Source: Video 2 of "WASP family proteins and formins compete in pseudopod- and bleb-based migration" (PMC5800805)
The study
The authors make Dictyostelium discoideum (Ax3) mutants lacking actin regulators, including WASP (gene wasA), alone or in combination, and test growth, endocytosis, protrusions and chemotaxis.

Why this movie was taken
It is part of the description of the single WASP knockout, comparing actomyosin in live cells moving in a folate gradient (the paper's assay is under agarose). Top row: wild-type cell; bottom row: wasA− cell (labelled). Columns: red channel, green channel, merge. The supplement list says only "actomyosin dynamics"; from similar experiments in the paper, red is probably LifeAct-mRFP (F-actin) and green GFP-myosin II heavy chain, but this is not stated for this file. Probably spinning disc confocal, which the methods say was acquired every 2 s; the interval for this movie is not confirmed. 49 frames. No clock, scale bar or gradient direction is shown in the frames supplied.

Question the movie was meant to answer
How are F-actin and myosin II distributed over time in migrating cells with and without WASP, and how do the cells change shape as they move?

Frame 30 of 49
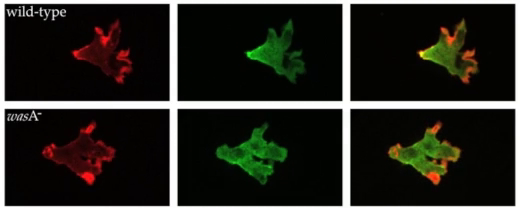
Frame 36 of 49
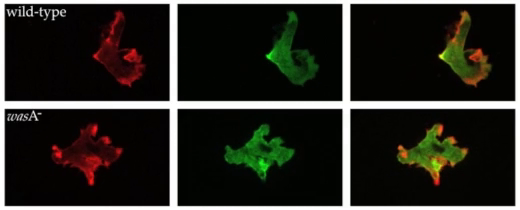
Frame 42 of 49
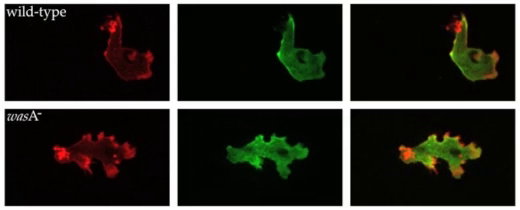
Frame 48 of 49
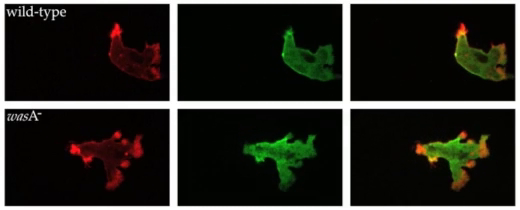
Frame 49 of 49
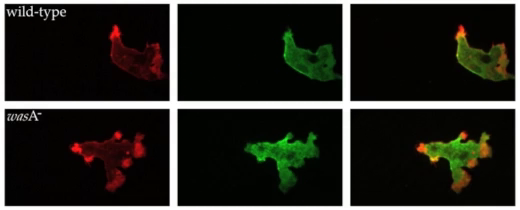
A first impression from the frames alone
The mutant concentrates myosin at failing side protrusions but not at its own rear. Seen: the lower lobe gains a strong myosin patch at its base from about frame 34, peaking near frame 38, and the upper finger becomes a myosin-rich stub around frames 38–39. Over the same frames the rear holds bright F-actin and little myosin. Inference: the cell can still recruit myosin locally, so the weak rear signal is unlikely to be a general shortage of myosin or contractility. Ongoing actin assembly at the rear may keep myosin out, or the side lobes may compete for a limited myosin pool. This within-cell control is stronger than the comparison between genotypes.

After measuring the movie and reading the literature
Mutant cell: myosin in side arms, not tail
In one filmed amoeba lacking the protein WASP, the motor protein myosin II gathered in two side arms while they were pulled in, but not in the tail, even where tail and side arms held similar amounts of filamentous actin.

Needed first and missing: more wasA− cells, z-stacks, and a Rac or SCAR reporter with myosin. Everything below concerns one mutant cell and one wild-type cell in one plane of a compressed video; cause is untested.

A crawling Dictyostelium cell normally gathers myosin II at its tail. The source paper already reports that WASP-null cells lack this enrichment and retract poorly (Fig. S2F). The question is whether such a cell still loads myosin elsewhere.

This one does. Its lower side lobe collects myosin from about frame 30-32, peaking at frame 38, and begins to shorten a few frames after the rise starts. The upper finger follows, peaking at frames 39-40 while shortening. The rear stays below the cell median throughout, while the wild-type rear averages 1.49 by the same measure.

The contrast survives two tests. At matched LifeAct intensity the rear carries 0.88 and the two side protrusions about 1.4. When edges are sorted by movement, mutant mid-cell edges gain myosin on retracting (1.24 versus 1.07 stationary), but rear edges do not (0.93 versus 0.94). Wild-type edges gain at both places (1.80 versus 1.15 at the rear, 1.67 versus 1.13 mid-cell).

Several measurements cut the claim down. Counting myosin blobs gives none in the rear, but only ten independent tracks exist and the rear is a small area, so this alone could be chance. Mid-cell recruitment is also weaker than in wild-type, so the defect may be graded, not rear-only. Rear myosin does not follow rear F-actin or rear speed, and was low before the rear became actin-rich. The lower patch may be inflated by merging lobes, though the finger and a later flank patch are bright in myosin without matching actin. The other wasp− cell in the paper has a moderate tail signal (Fig. 5E).

The first reader's mechanisms fare unevenly. Intact contractility is right but already published (azide test, Fig. S3C). Exclusion by actin amount is disfavoured; competition for a limited pool is unsupported. I infer, from later work by the same group showing active Rac and SCAR at wasA− rears (PMC6926487), that the rear keeps front identity. Myosin at retracting pseudopod tips is itself known (PMC3192770). What remains is a within-cell refinement of a published phenotype, worth testing by imaging active Rac and myosin together in many cells.

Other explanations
1. General partial weakening of myosin recruitment, worst at the rear (~15%). For: mutant mid-cell retracting edges 1.24 vs wild-type 1.67. Against: local peaks reach 2.5-2.8x median, and azide contraction is normal in wasp− (Fig. S3C). One cell each.
2. Focal plane, thickness or lobe collapse (~10%). For: R also rises at the lower base (2.1-2.4x) as lobes merge; single plane, a rear cap elsewhere cannot be excluded. Against: finger and f44-46 flank patch (G 2.2-2.3, R 0.9-1.0) are myosin-specific.
3. Simple exclusion by amount of F-actin (~8%). For: rear is actin-rich and myosin-poor. Against: lobe base has equal or more LifeAct and more myosin; rear myosin was low before rear actin rose.
4. Competition for a limited pool (~5%). For: level correlation of rear with lower lobe -0.54, with finger -0.68 over f27-49 (the latter just outside its shift range of -0.65). Against: frame-to-frame -0.03 and -0.08; the patch excess is only about 5-7% of cell GFP at f33-40; rear low with or without patches.
5. Single-cell chance (~7%). The paper states rear myosin in about half of cells during control and scar− motility, so one capless cell says little about genotype.

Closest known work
PMC5800805 (opened, source) is nearest: same tail deficit and intact contractility; lacks side-protrusion recruitment, the actin-matched comparison and edge-motion test. That within-cell contrast, in one cell, is what is left as new.
PMC6926487 (opened passages): same mutant, Rac/SCAR/F-actin at rear; no myosin II imaging found in my word searches.
PMC3192770 (opened passages): myosin II at tips of retracting pseudopods and rear; not WASP mutants.
PMC6449030 (opened passages): actomyosin accumulates in retracting aspirated lobes; not WASP mutants.
PMC4598863 (opened passages): formin ForA in retracting zones, myosin-driven rear; different gene.
PMC7725310 (opened passages): cortical myosin and pseudopod kinetics; no wasA− myosin found.
PMC7265309 (abstract only): RhoA-myosin retraction of side protrusions in dendritic cells.

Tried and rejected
Duplicates, misregistration, green saturation, bleaching: not the cause. Rear zone widths 8-25 px: means 0.79-0.93. Blob counting as proof of exclusion from the rear: dropped, 0 of 10 tracks is compatible with chance. Competition by correlation and rear myosin versus speed: not supported. Actin-amount exclusion: disfavoured by matching. Replicates in V1, V4, V7: none usable.

